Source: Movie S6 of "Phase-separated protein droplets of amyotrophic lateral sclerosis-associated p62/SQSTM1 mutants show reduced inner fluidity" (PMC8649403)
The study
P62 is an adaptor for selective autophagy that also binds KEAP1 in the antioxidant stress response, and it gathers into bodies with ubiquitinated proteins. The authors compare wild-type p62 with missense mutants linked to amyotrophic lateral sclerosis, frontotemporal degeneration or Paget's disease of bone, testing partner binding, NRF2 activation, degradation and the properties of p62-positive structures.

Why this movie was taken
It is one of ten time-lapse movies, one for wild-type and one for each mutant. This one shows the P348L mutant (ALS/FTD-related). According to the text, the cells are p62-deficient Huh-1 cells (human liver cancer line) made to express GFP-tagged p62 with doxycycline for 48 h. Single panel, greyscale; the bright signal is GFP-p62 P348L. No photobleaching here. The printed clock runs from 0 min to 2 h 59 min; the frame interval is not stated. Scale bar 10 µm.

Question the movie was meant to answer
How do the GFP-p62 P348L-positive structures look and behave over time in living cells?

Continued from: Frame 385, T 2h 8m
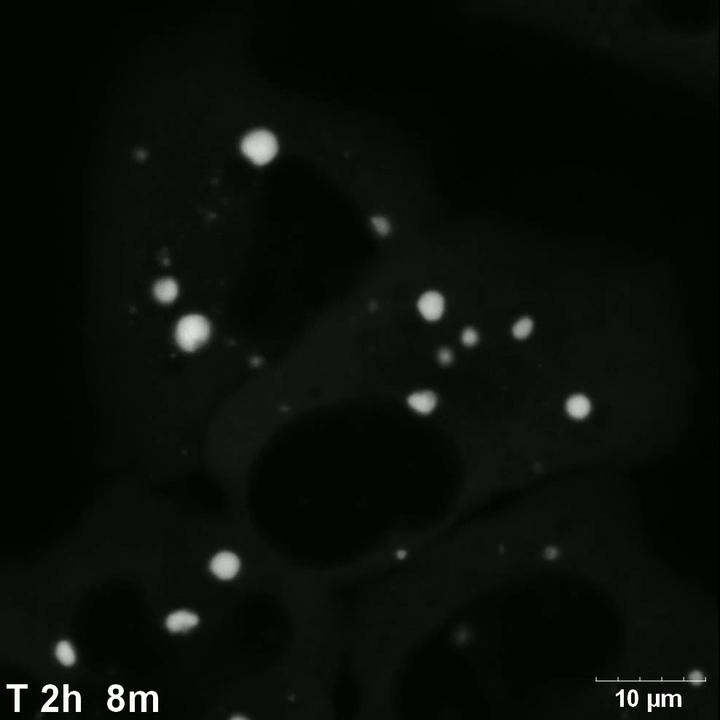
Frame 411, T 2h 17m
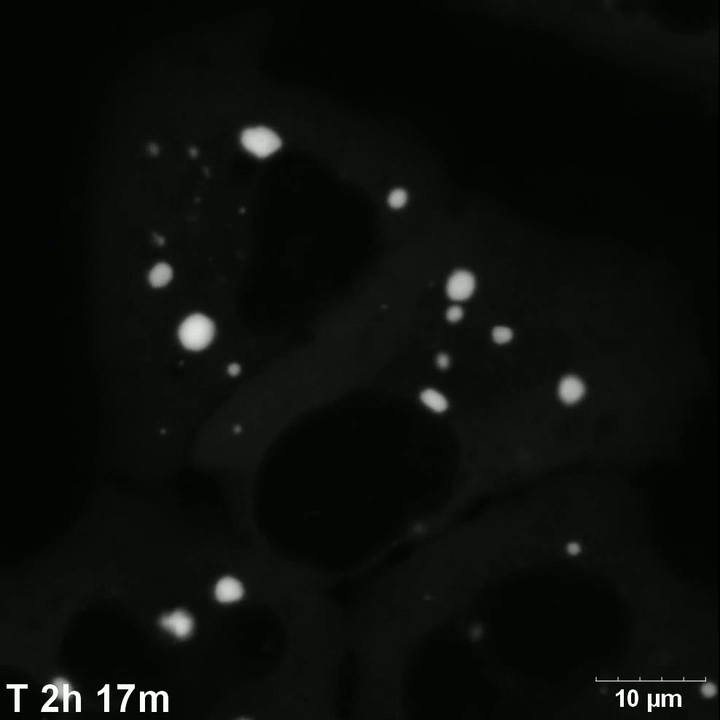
Local forces in the cytoplasm keep deforming the mutant bodies even though surface tension can still pull them back. Beside the central nucleus, the once mottled body shows two lobes at 2h 10m and a notch at 2h 12m, then becomes a smooth rod by 2h 14m. It stays elongated along the nuclear edge at 2h 17m. Its units have probably coalesced, although rotation could hide the seam; squeezing or attachment may be what keeps the merged body from rounding up.

In the upper-left cell, the largest body is oval at 2h 15m and round by 2h 17m, again suggesting a fluid interior. The body capping that nucleus does the opposite, going from dented at 2h 12m to oval and then lemon-shaped, so its recovery was temporary.

The two divided pieces move farther apart, to about 4.5 µm. One now lies next to the large round body with a narrow gap, so fusion is possible but not seen. The rim punctum repeatedly dims and sharpens, probably from focus changes, and the large bodies show no clearance.

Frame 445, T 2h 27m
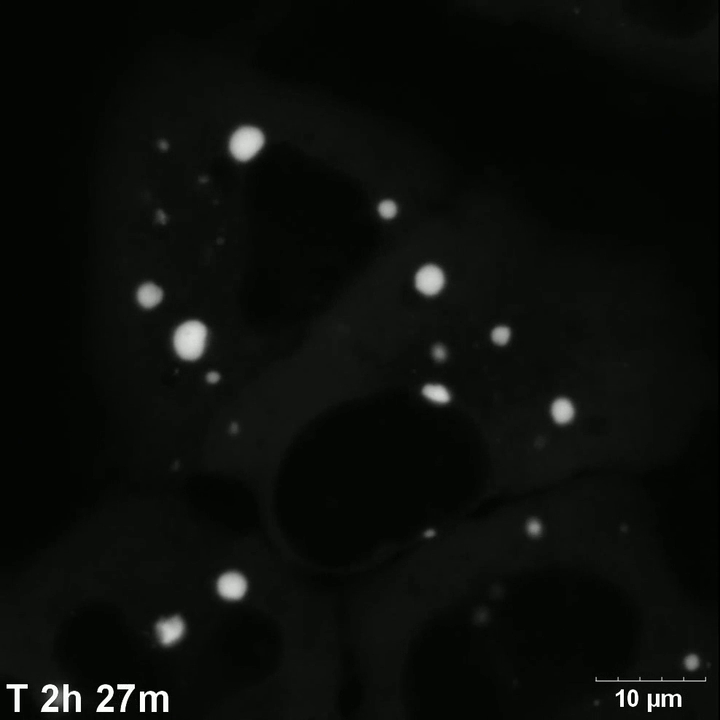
Mutant p62 bodies can coalesce like viscous droplets, and this is the clearest fusion so far. In the central cell, one of the two pieces from the smaller body's division closes its narrow gap with the large round body and forms a snowman shape at 2h 18m. The pair becomes a single teardrop by 2h 20m, with no seam, and is nearly round by 2h 22m and round by 2h 24m. The merged body ends only slightly larger, as expected when so small a volume is added. Relaxation within about 6 minutes of contact implies a slow fluid, so P348L does not abolish fusion. The same large body had earlier failed to merge in contacts lasting up to about 8 minutes, which therefore probably reflects a local barrier, such as a membrane, or contact that was never complete.

The other divided piece persists and rounds up, so division has led to remixing rather than visible degradation. The body at the nuclear edge stays elongated, and the once cavity-bearing body is lobed again, so attachments or stiffness may still restrain some bodies. The body capping the upper-left nucleus rounds up, stretches again by 2h 26m, then partly recovers.

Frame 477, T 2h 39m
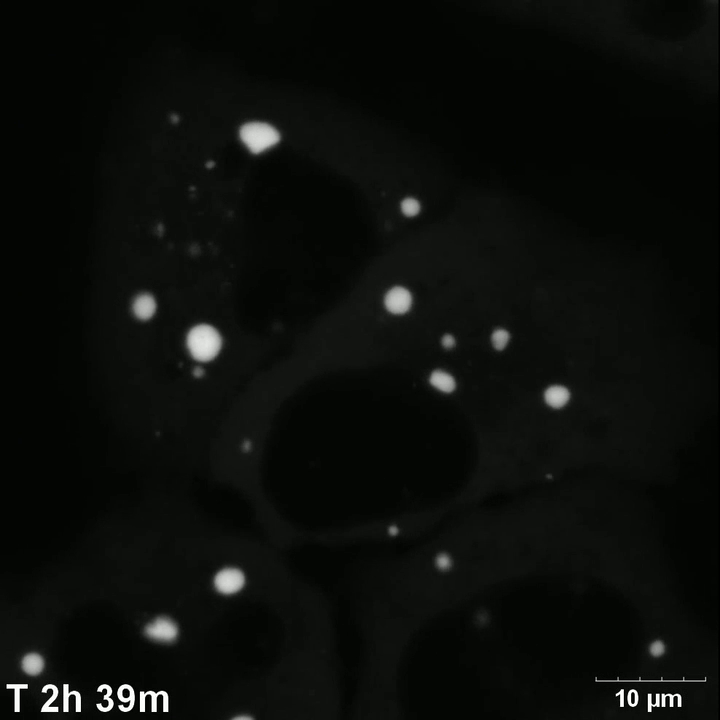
The mutant bodies stay deformable and largely recover, so their fluid behaviour persists late in the movie. In the central cell, the round body that absorbed its small neighbour becomes oval at about 2h 31m to 2h 33m, then rounds up by 2h 39m after moving about 3.5 µm. The upper-left cell's largest body also relaxes gradually from oval to round, while a punctum stays beside it without visibly merging. The body capping that nucleus does the opposite: nearly round at 2h 34m, it widens and becomes a wedge pointing toward the nuclear corner by 2h 39m, probably moulded between nucleus and cytoplasm or pulled by an attachment.

In the lower-right cell, a punctum travels nearly 9 µm, with its fastest step at about 2h 30m to 2h 31m and slower movement afterward. Such uneven motion suggests intermittent motor transport, though cytoplasmic flow could contribute. The body at the central nuclear edge shortens slightly without rounding up, and the once cavity-bearing body remains irregular. Clearance of large bodies is still not visible.

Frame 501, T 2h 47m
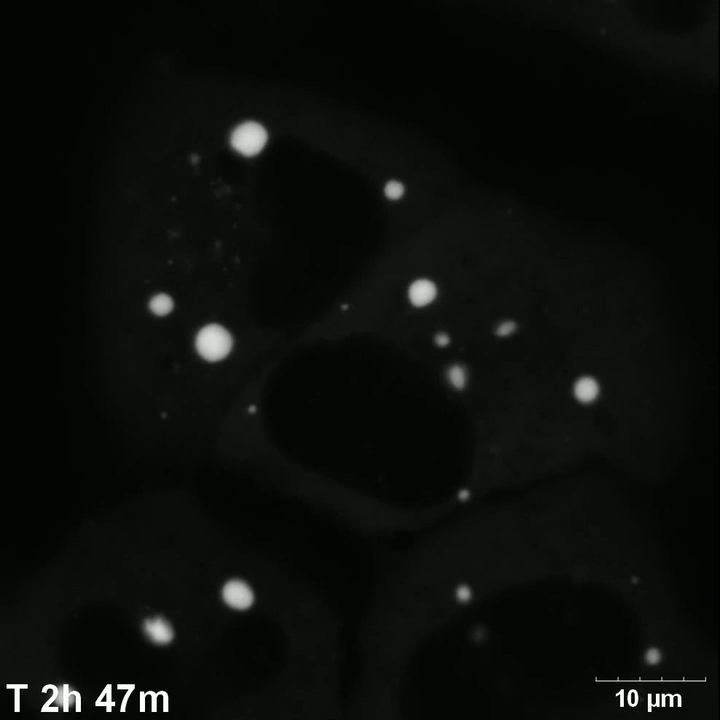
Surface tension clearly wins in the body capping the upper-left nucleus. The wedge narrows to a lemon shape at 2h 40m, turns blunt by 2h 41m and is round by 2h 42m, then stays round to 2h 47m. Rounding within about 3 minutes of a pointed shape fits a fluid mutant body freed from a pull or a confining surface, so its repeated distortions have not hardened it.

The same cell's largest body probably absorbs its punctum. The punctum touches it by 2h 41m and is gone at 2h 42m, leaving only a slight corner that smooths by 2h 44m, though the punctum may instead have left focus.

In the central cell, the nucleus tilts and its edge shifts. The body against it stays elongated but turns its long axis, becoming smaller and dimmer, as does the remaining divided piece nearby. Focus or tilt explains this more simply than p62 loss, so clearance is still not shown. The once cavity-bearing body becomes more compact but remains elongated.

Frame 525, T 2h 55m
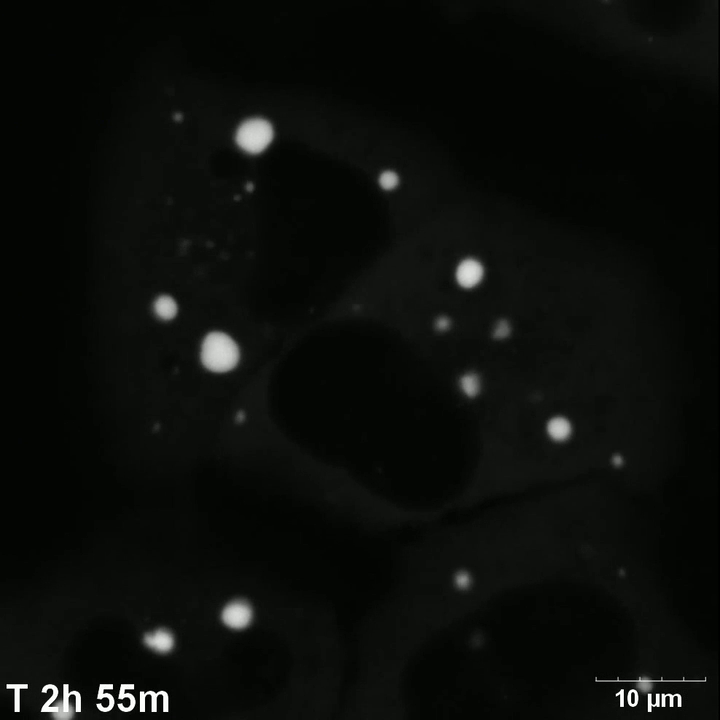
Transport, rather than fusion, dominates this interval. In the central cell, a punctum leaves the rim beneath the nucleus and ends about 14 µm away, near the cell border. It jumps about 5 µm between 2h 48m and 2h 49m, moves little until 2h 53m, then covers over 6 µm by 2h 55m. If this is one punctum throughout, such runs and pauses suggest intermittent motor-driven movement, perhaps of p62 attached to a vesicle. Two larger bodies shift 4–5 µm; the one that earlier absorbed a neighbour stays nearly round as it goes, so transport need not deform a body.

The upper-left cell's largest body becomes slightly oval at 2h 49m to 2h 50m and ends slightly angular, probably under continuing local force. The once cavity-bearing body regains a nub from 2h 52m, so its compaction was temporary. The smaller bodies near the central nucleus stay separate but dim and soften, which fits a focus change better than degradation. The large bodies still show no clearance.

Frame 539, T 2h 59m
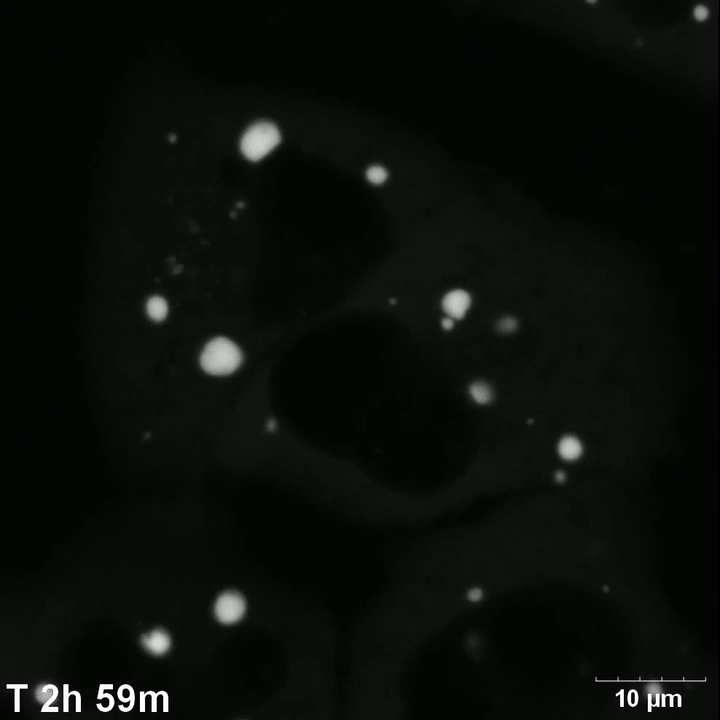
One mutant body probably begins a last fusion while a second partner stays separate. In the central cell, the large round body that absorbed one of the two divided pieces moves 3–4 µm toward the other piece, now a punctum near the nucleus, and lies beside it at 2h 56m. By 2h 57m the body carries a bright nub, with the punctum still just outside. The nub broadens into a blunt point by 2h 59m, as if surface tension were drawing it in, yet the punctum remains distinct. The nub may be a second small body that came into focus, part of the punctum, or material pulled from the large body.

The punctum that ran to the cell border returns about 5 µm and stops next to another round body, which suggests reversible transport. The body capping the upper-left nucleus stretches again by 2h 55m and ends flattened on its nuclear side, probably moulded by the nucleus.

Over three hours, P348L bodies deform, recover, divide and sometimes fuse, so they behave largely like viscous droplets. None of the large ones is cleared. All four main bodies of the upper-left cell have grown, the two largest from about 2.5 and 2.7 µm to 3.0 and 3.2 µm across, so in that cell supply probably outpaces removal.

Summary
P62 P348L collects into cytoplasmic bodies in cells lacking their own p62. From other work, p62 filaments and ubiquitinated proteins condense into such bodies, and LC3 binding can deliver them to autophagosomes. Here surface tension competes with forces that are probably nuclear, cytoskeletal or membrane-borne. In the central cell, a round body squeezed at the nuclear edge became a dumbbell and divided at about 19m; its daughters met again but did not re-merge. Across the nucleus, a two-lobed body at 37m was nearly round by 41m. One daughter and a third body abutted on and off from 1h 33m to 1h 49m, then parted. Nearby, a small body became a beaded chain by 1h 42m and two pieces by 1h 46m. One piece touched a large body at 2h 18m, and the pair was round by 2h 24m. In the upper-left cell, a wedge-shaped body rounded between 2h 39m and 2h 42m, but was flattened against the nucleus by 2h 59m. Puncta made intermittent runs, probably motor-driven. Large bodies were not cleared, and those of the upper-left cell grew.

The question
The movie answers it largely. The P348L structures are mostly round, up to 3–4 µm across, with small puncta. They move, deform, divide, recover within minutes and sometimes fuse, like viscous droplets. The best evidence is the division at 19m, the recovery at 37m–41m, the fusion at 2h 18m–2h 24m and the rounding at 2h 39m–2h 42m. Behaviour is not uniform: the once cavity-bearing body in the lower-left cell is nearly round for much of 1h 4m–1h 48m, but irregular before and lobed again afterward. This movie cannot show internal mobility or LC3 and KEAP1 binding. In the companion bleaching movies, a bleached spot refilled halfway in about 3 minutes in a P348L body and about 1 minute in a wild-type body, one body each; the authors report reduced inner fluidity in all the mutants (PMC11864674). In the wild-type companion field, bodies also sit side by side for many minutes before merging, and their number falls from about 15 to 8, whereas here it stays at 11–15. One field each cannot establish a difference.

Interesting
First, meeting did not ensure fusion. The daughters of the 19m division did not re-merge although they share a composition, and another pair stayed apart through contacts of up to about 8 minutes, whereas a smaller partner merged within 6. A membrane, surface coat or incomplete contact may intervene. I am fairly sure of the contrast, but not its cause, and wild-type bodies also hesitate. Three-dimensional imaging with membrane, ubiquitin and KEAP1 markers, then correlative electron microscopy, could test it.

Second, two bodies divided (19m and 1h 46m), with volume or signal largely conserved, and one piece later remixed. Membrane wrapping, motor pulling or nuclear squeezing could do this. I am confident of both divisions. Labelled LC3 and microtubules, with ATG-gene loss or nocodazole, could separate these causes.

Third, all four main bodies of the upper-left cell grew, the largest from about 2.7 to 3.2 µm, with about half as much signal again, while a central-cell body barely changed. Continued synthesis, absorbed puncta or blocked turnover could enlarge them; slow focus drift is less likely but possible. Confidence is moderate; volume measurements after doxycycline washout, with and without bafilomycin, would help.

